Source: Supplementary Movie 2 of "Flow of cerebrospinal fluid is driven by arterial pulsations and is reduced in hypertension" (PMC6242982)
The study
The authors track fluorescent particles in the CSF of living, anaesthetised mice to measure flow in perivascular spaces, the spaces alongside brain arteries, and test what drives that flow.

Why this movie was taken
CSF flow, electrocardiogram (ECG) and respiration were recorded together. Male C57BL/6 mice, 8-12 weeks old, were imaged by two-photon microscopy at 30 Hz through a sealed cranial window over the middle cerebral artery territory. Left: blood vessels filled with intravenous FITC-dextran (shown red) and 1 µm microspheres infused into the cisterna magna (shown green; colours were swapped for display). Thin coloured lines beside particles are probably their recent tracks; the vertical dashed line in the plots probably marks the current frame. Right, top to bottom: v_rms, the root-mean-square speed of all tracked particles at each instant (cyan, µm/s); ECG (red); respiration (green). Clock 0 to 60 s; scale bar 40 µm. The vessels are not labelled individually.

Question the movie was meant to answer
How do the microspheres move over time, and does their speed have any relation to the heartbeat or to breathing?

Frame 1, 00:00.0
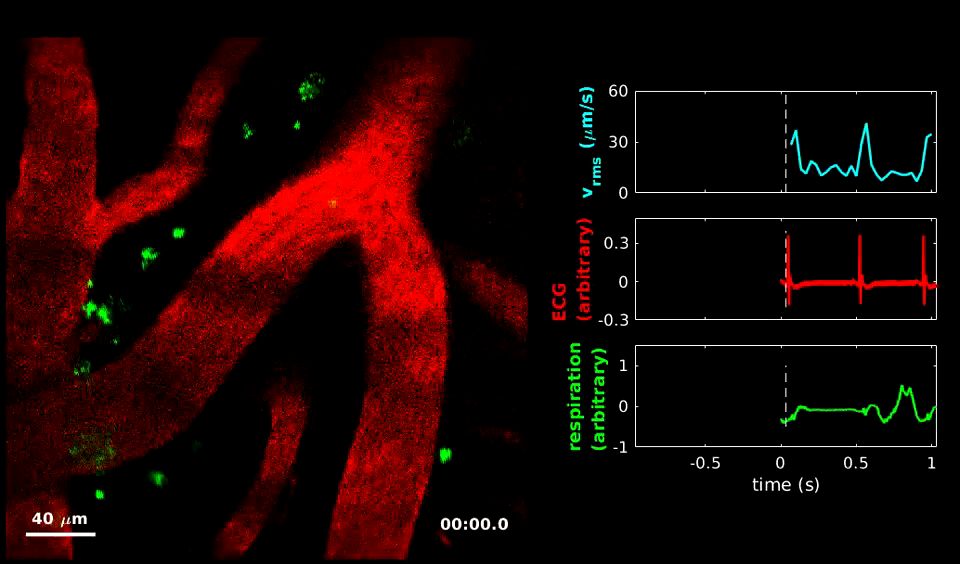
The brain surface here carries blood in branching pial vessels, while CSF moves outside their walls. FITC-dextran fills only the lumens, so the vessel wall, the perivascular fluid and the tissue all stay dark. Microspheres, too large to pass readily into brain tissue, mark where CSF is accessible: most lie beside vessels, several clustered between the wide vessel and the forked one. The forked vessel is probably a middle cerebral artery branch, though its identity isn't labelled.

With each heartbeat a pressure wave stretches arterial walls, which should push on the surrounding fluid. Breathing could also move CSF by changing venous and intracranial pressure. The recording asks which rhythm the fluid follows.

A single image cannot show flow, and no tracks have formed yet, but the plots run ahead to 1 s. The heart beats about every 0.45 s, slow for a mouse and probably reflecting anaesthesia. Particle speed rises from roughly 10–15 to 35–40 µm/s just after the first two R waves, and is climbing again around the third. The respiratory deflection near 0.8 s brings no matching surge. This favours cardiac timing, but three beats and one breath are too few to decide, and v_rms carries no direction, so net transport remains unknown.

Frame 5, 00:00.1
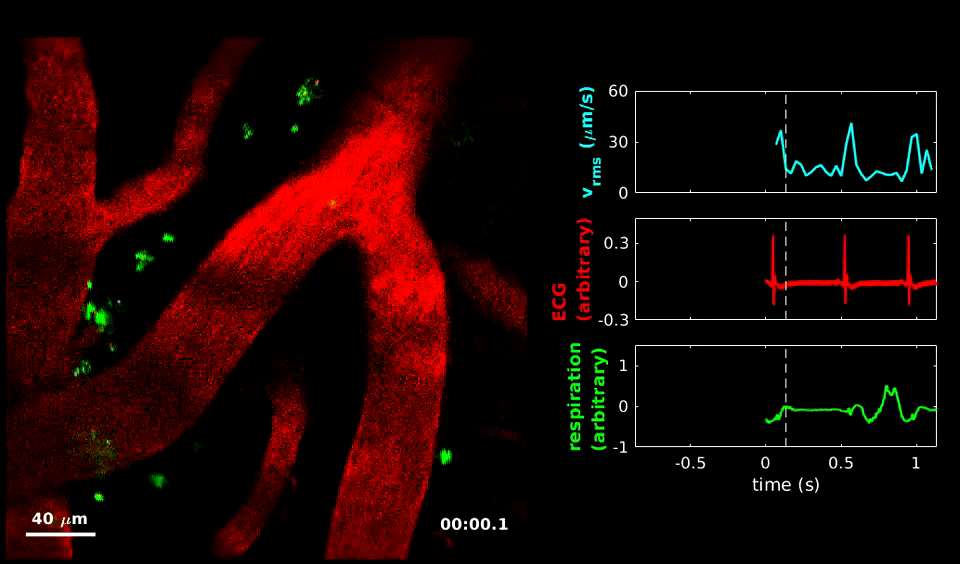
The first heartbeat pushes CSF along the space between the wide vessel and the forked vessel. Two microsphere groups there move about 4–7 µm in roughly 0.1 s, both toward the cluster lower in that space and roughly parallel to the forked vessel. The bead beside the right-hand branch moves only about 1–2 µm, outward from the fork. CSF there is either slower or not pushed at the same instant, so v_rms, which averages all tracked beads, probably understates the fastest flow.

The push is brief: v_rms peaks near 37 µm/s about 0.05 s after the R wave, then falls to roughly 14 µm/s by the current time. That delay would fit the pressure wave reaching the pial arteries and moving their walls, though no wall motion can be resolved in a single beat here. The third surge now also completes, with a smaller rebound after it.

The first beat overlaps a respiratory deflection. The second surge starts while breathing is flat but peaks as a small deflection begins, so it separates the two rhythms only partly. One short displacement cannot separate net flow from back-and-forth motion.

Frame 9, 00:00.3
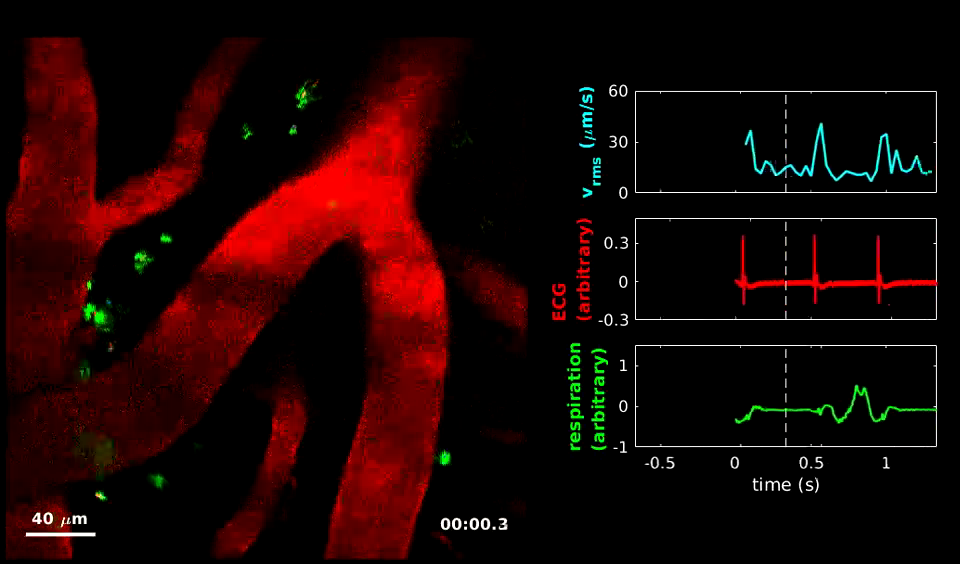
The heart is between beats, and the CSF between the wide and forked vessels has nearly coasted to a stop. Microspheres there shift by only about 1–2 µm in 0.2 s, while v_rms stays near 10–18 µm/s. Much of that floor is probably Brownian jiggling and position error, since diffusion alone could give a free 1 µm bead an apparent speed near 9 µm/s from frame to frame. The bead beside the right-hand branch is the exception in pattern: it keeps sliding outward by about 0.7 µm every 0.1 s, so CSF on that side never had a clear push to coast from.

The groups pushed by the first beat do not visibly return. That argues against a fully reversing slosh, but one incomplete cycle cannot establish net transport.

The large respiratory deflection near 0.8 s, still without a surge, remains the better evidence for cardiac timing. A smaller bump near 1.2 s, about 0.25 s after an R wave with breathing flat, could be late-cycle motion or tracking noise.

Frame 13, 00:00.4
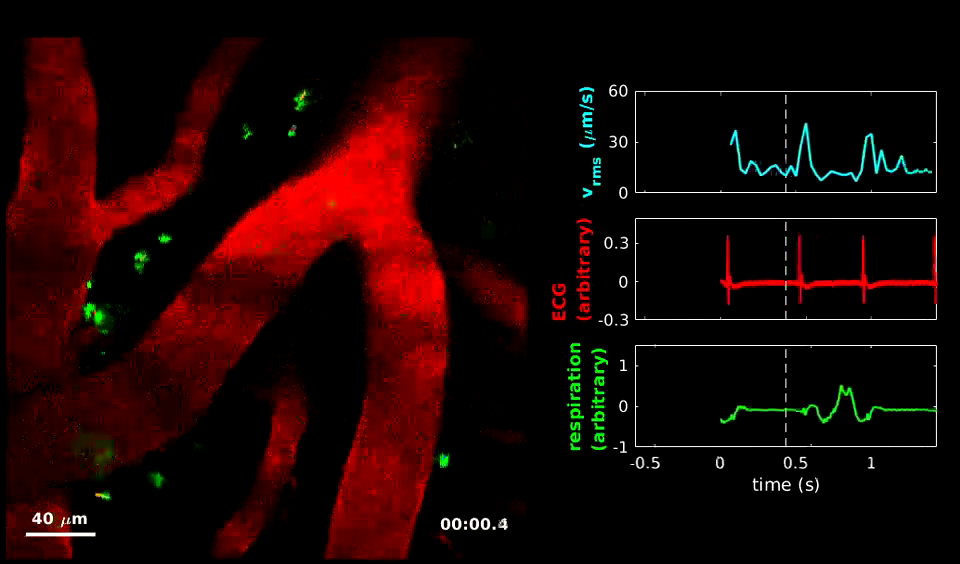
The heart is late in its filling phase and the CSF between the wide and forked vessels is idling before the next beat. Most microspheres there stay within a micrometre or two of where the first beat left them, and v_rms sits near 10–16 µm/s. No clear return stroke is visible, though the cycle ends only with the R wave due at about 0.53 s. The bead beside the right-hand branch does the opposite: it has slid about 4 µm outward since the start and moves faster now than just after the beat. The two branches may therefore carry CSF at different moments of the cycle, although this is one bead in one cycle.

The extended plots add a useful control. After about 1.25 s, v_rms stays near 12–13 µm/s while both the heart and breathing are quiet, which supports reading that level as a baseline. The fourth R wave arrives near 1.42 s. The R–R intervals are uneven, roughly 0.48, 0.42 and 0.47 s, yet each of the first three surges still peaks about 0.05 s after its own R wave. Such tracking of irregular beats is hard to explain by an independent rhythm, though the sample is small. The shorter interval spans the large respiratory deflection, so breathing may also modulate heart timing.

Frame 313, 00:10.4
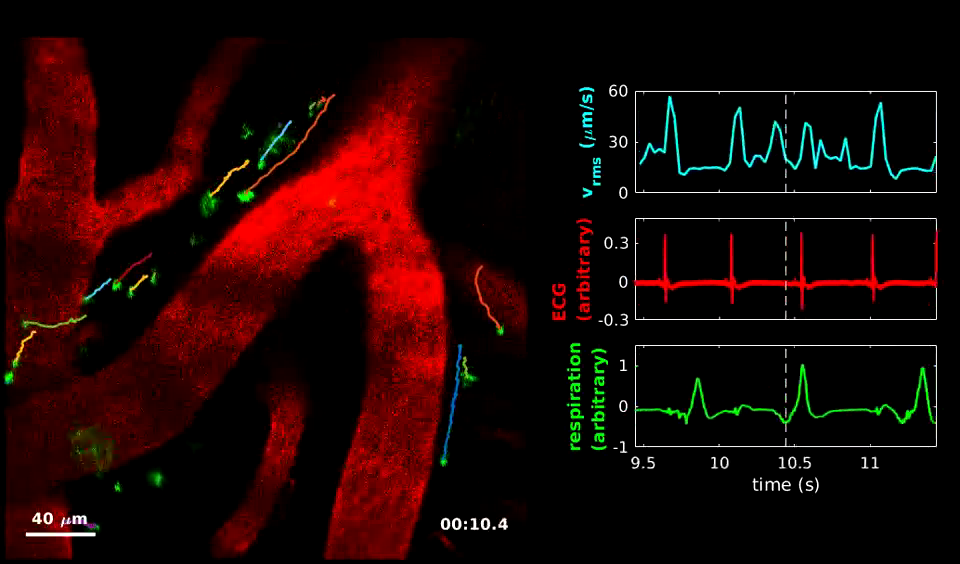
CSF is carrying beads outward along both branches of the forked vessel. Tracks beside each branch run from the trunk end to a bead farther out, the longest about 75 µm and with little retracing, so pulses add up to net transport. If the trunk is the upstream artery, CSF runs with the blood, though blood direction isn't visible here. The first bead beside the right-hand branch slid 60 µm out of view within 3 s, about 19 µm/s. Beads there are slowest 0.1–0.2 s after the R wave and faster later in the cycle, whereas beside the left branch nearly all motion comes in the first 0.1–0.15 s.

Two flows break the simple outward picture. Some beads leave the left space across the wide vessel. Below the left branch, several in turn move about 30 µm back toward the fork's crotch, perhaps a side current.

R waves near 9.65, 10.08, 10.55 and 11.02 s each precede a surge of 40–57 µm/s by about 0.03–0.05 s. Breaths near 9.86 and 11.34 s bring none, and the breath coinciding with the 10.55 s beat doesn't enlarge its surge. The extra peak near 10.38 s has no R wave. Several beads on both sides do creep forward 2–7 µm then, so some late-cycle flow is real, though mislinked tracks probably inflate it.

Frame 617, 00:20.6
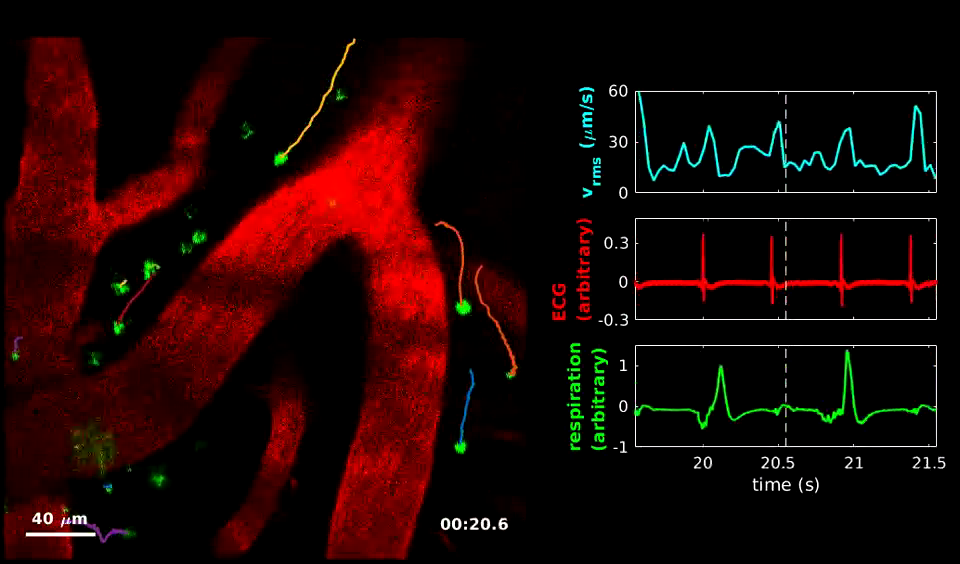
CSF still transports beads outward along both branches after some 22 more heartbeats, while individual beads travel unevenly. The long-tracked bead to the right of the right-hand branch has gained only about 27 µm in 10 s, averaging under 3 µm/s, while beads closer to that branch have covered 70–130 µm in 4–6 s. It is probably in a slow lane or dragging on a wall. The faint clump over the left branch has not moved, so it is probably stuck. Beads below the left branch still drift back toward the crotch.

R waves near 20.00, 20.46, 20.92 and 21.38 s are each followed within about 0.05 s by a surge of 38–51 µm/s. The breath near 20.12 s falls in a speed minimum, and the one coinciding with the 20.92 s beat adds no height.

The 27 µm/s plateau near 20.3 s is different: one bead just right of the fork advances about 20 µm before the next R wave while most neighbours idle. Over these 10 s, beads beside the right-hand branch average about 11 µm/s at 0.12–0.24 s after an R wave but about 28 µm/s late in the cycle. The plateau is therefore probably ordinary late-cycle flow on that side. A delayed breathing effect is less likely, since no plateau follows the next breath.

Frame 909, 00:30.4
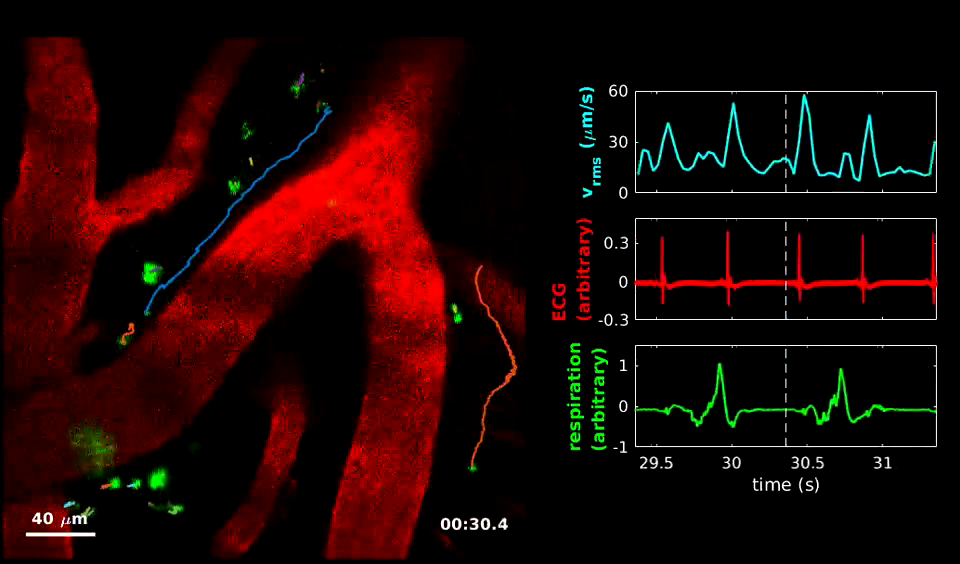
CSF keeps carrying beads outward along both branches, but at very uneven rates. A new track beside the left branch runs about 155 µm with almost no retracing. It was absent 10 s ago, so that bead averaged at least 16 µm/s. The slow bead right of the fork has sped up, gaining about 60 µm, and still creeps outward at roughly 8 µm/s, which supports slow and fast lanes or intermittent wall contact. A large bright group of beads in the space beside the wide vessel is itself drifting outward, so it is a travelling cluster rather than a deposit. Below the left branch, more beads have drifted toward the crotch and gathered beside a bead that hasn't moved.

R waves near 29.54, 29.97, 30.45 and 30.87 s precede surges of 41–58 µm/s by 0.03–0.05 s; the 29.92 s breath falls in a minimum.

Smaller bumps recur about 0.3 s after an R wave. The 30.75 s bump coincides with a breath, but those at 29.43 and 30.35 s do not. In this interval beads beside the right-hand branch are also faster late in the cycle (about 21 µm/s) than at 0.12–0.24 s after the R wave (about 9 µm/s). A late-cycle cardiac component is therefore likely. Arterial wall recoil could produce it, but that is a guess.

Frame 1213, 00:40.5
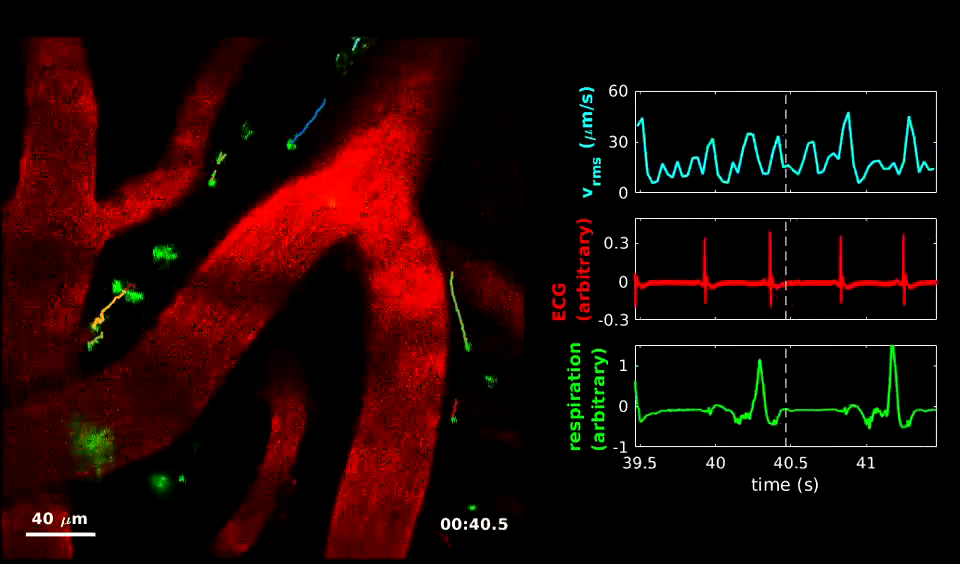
CSF still carries beads away from the trunk end along both branches, and the bead population is turning over. Tracks of about 30 µm on the left and 45 µm on the right end at the beads farther out, while new beads appear near the trunk's upstream edge. The slow bead right of the fork has come to rest about 17 µm beyond its place ten seconds ago and has not moved for several seconds, so it has probably stuck. Several beads that had gathered below the left branch have gone, so that gathering was at least partly temporary, though leaving the focal plane could also explain the loss. The stuck clump over the left branch is clearly brighter than before but no wider.

Cardiac timing holds, but is less clean: R waves near 39.93, 40.37, 40.83 and 41.25 s precede peaks of 32–47 µm/s by about 0.05 s. The 40.23 s peak, as high as some of these, overlaps a breath's onset; newly entering beads move then while most others idle. The 40.65 s peak comes with breathing flat, and the larger breath near 41.18 s brings no surge. This favours late-cycle motion or tracking changes over breathing.

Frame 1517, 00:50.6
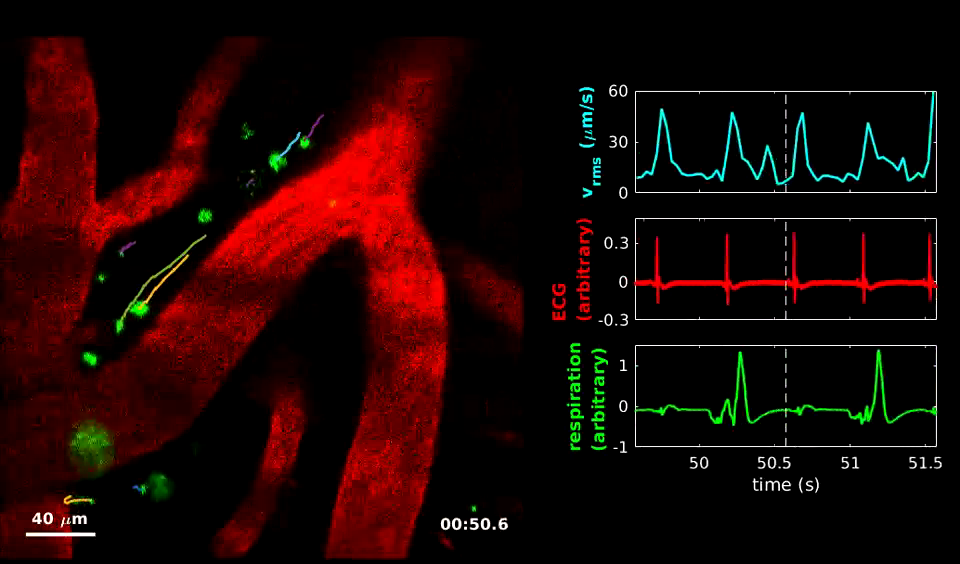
CSF still carries beads outward beside the left branch. From about 42.5 to 47 s a large bead group entered beside the trunk and moved down that side, and nearly every beat drove v_rms to or beyond the plot's 60 µm/s ceiling, the strongest run so far. Now tracks of about 40 and 70 µm run away from the trunk end with little retracing. After the 50.18 s beat, beads there shift forward by only a few µm, then hold without a visible return, which fits pulsed net transport. The moving beads beside the right-hand branch are gone, carried on or out of the focal plane, so flow there can't be judged.

Cardiac timing is clean again. R waves near 49.72, 50.18, 50.63 and 51.09 s precede surges of 41–49 µm/s by about 0.03–0.05 s. The beats away from breaths (49.72 and 50.63 s) drive surges as large as the others, and the breaths at 50.27 and 51.18 s peak while speed is already falling.

The 50.45 s bump is probably not bulk flow. Most beads idle then, while one track beside the wide vessel, below the left branch, lengthens by roughly 10 µm, either from one bead's motion or from mislinking. Between most other beats v_rms now lies low and flat, as expected if late-cycle motion comes mainly from the right-hand side, which has no moving beads here.

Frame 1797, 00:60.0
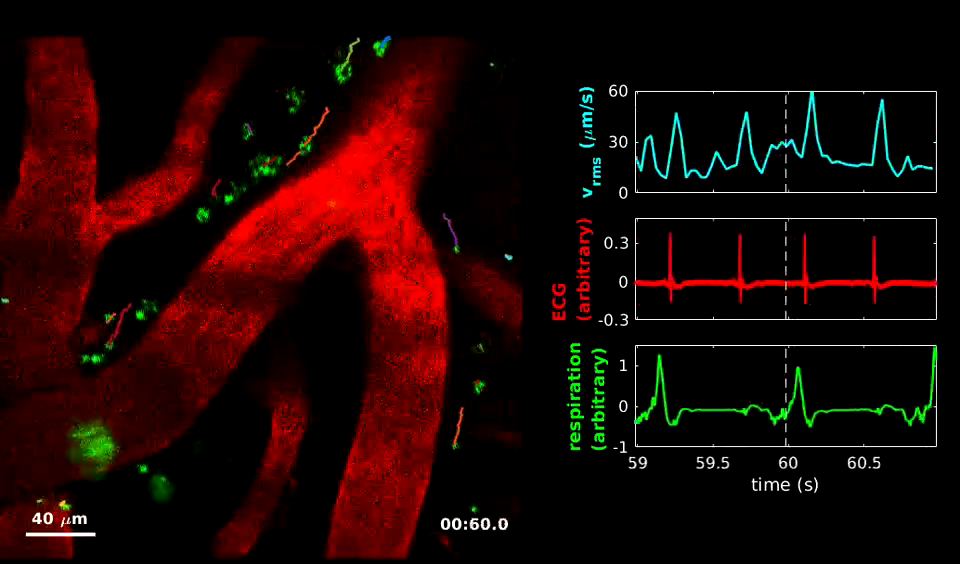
CSF still carries beads outward from the trunk along both branches at the end of the minute. Fresh tracks of about 20 µm run beside the right-hand branch, so its emptiness ten seconds ago was a gap in bead supply or focus rather than lost flow. More beads have arrived beside the trunk, while the clump over the left branch stays put, almost certainly stuck.

The heartbeat pattern faltered once in between. At about 55.5–56.7 s three beats gave only 29–38 µm/s, hardly above a restless v_rms between them, although the ECG stayed regular. Most beads beside the left branch were then clustered and idle, so the sample of moving beads had probably changed rather than the drive.

R waves near 59.22, 59.68, 60.11 and 60.57 s precede surges of 47 to at least 60 µm/s by about 0.05 s. The tallest follows a breath, but the 60.57 s beat reaches about 55 without one.

The 59.9–60.0 s plateau precedes its R wave and overlaps a breath's onset, as does the 59.08 s peak. Most beads barely shift during the plateau, but one beside the right-hand branch steps about 5 µm and one below the left branch about 4 µm, so late-cycle flow probably contributes, along with relinking; a small respiratory effect remains possible.

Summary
With each heartbeat, CSF beside the left branch of the forked vessel, probably a middle cerebral artery branch, surges outward and nearly stops within about 0.15 s. Averaged over the minute, beads there move at roughly 40–50 µm/s in the surge and 0–12 µm/s afterwards, with only brief, small backward steps. Beads beside the right-hand branch also travel outward, typically about 20 µm/s overall for beads near its wall, but with another rhythm: slowest 0.1–0.2 s after the R wave, fastest late in the cycle and around the beat. Speeds vary between lanes, and one bead right of the fork slowed and stuck. Some beads leave across the wide vessel, and beads below the left branch drift the other way, toward the crotch. The vessels themselves shift sideways by about 0.5–1 µm with each beat, during the left-side surge. This links flow to vessel motion, but whole-vessel displacement and wall expansion aren't cleanly separated. Modelling that extracted rigid vessel motion from this recording found that wall motion alone gives oscillation but little net flow without a pressure gradient (PMC7771676), so what drives the net transport remains open.

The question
Bead speed follows the heartbeat. Of 134 beats, about 94% bring a v_rms peak more than 1.5 times that cycle's quiet level, with a median near 47 µm/s over about 14 µm/s, one or two frames after the R wave. Cardiac phase accounts for about 63% of the variation in v_rms and respiratory phase for about 2%. Beats near a breath surge no higher than beats away from one (46 versus 48 µm/s). With the heartbeat removed, breathing explains about 2% of the remainder, barely above chance, and nothing detectable in bead speed along the vessel. Some extra peaks near 40.23, 59.08 and 59.95 s fall at breath onset, so a weak effect isn't excluded. Most extra peaks fall 0.25–0.4 s after an R wave, when right-side beads are fast. Around 55.5–56.7 s the pattern briefly faded. The movie establishes timing, not cause.

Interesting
First, breathing adjusts heart timing. R–R intervals average 0.430 s when a breath peak falls in the last 0.2 s of the interval (38 intervals) and 0.465 s when none falls in it (61). This fits respiratory sinus arrhythmia, in which vagal drive lets the heart speed up in inspiration (PMC5157093); quite sure of the pattern, not of the mechanism. Atropine would test it.

Second, the two branches pulse out of step. The right-side delay recurs in every ten-second block, but beads there are fewer. Different branch geometry or downstream compliance could cause it, and vessel displacement may contribute. Recording both sides faster than 30 Hz alongside branch diameters would decide.

Third, outward flow follows the outer flanks, while below the left branch most beads that moved more than 10 µm went toward the crotch, stepping briefly backward at each beat. This may be a recirculating or side current; modelling predicts slow flow near a bifurcation (PMC7771676), and pial spaces are often asymmetric, two-sided lobes (PMC10351203). Moderately sure of the direction. Three-dimensional tracking would show where these beads go.

Fourth, the stuck clump over the left branch grows about threefold brighter without widening, consistent with beads being trapped, though focal drift is possible; low confidence. Repeated z-stacks would decide.

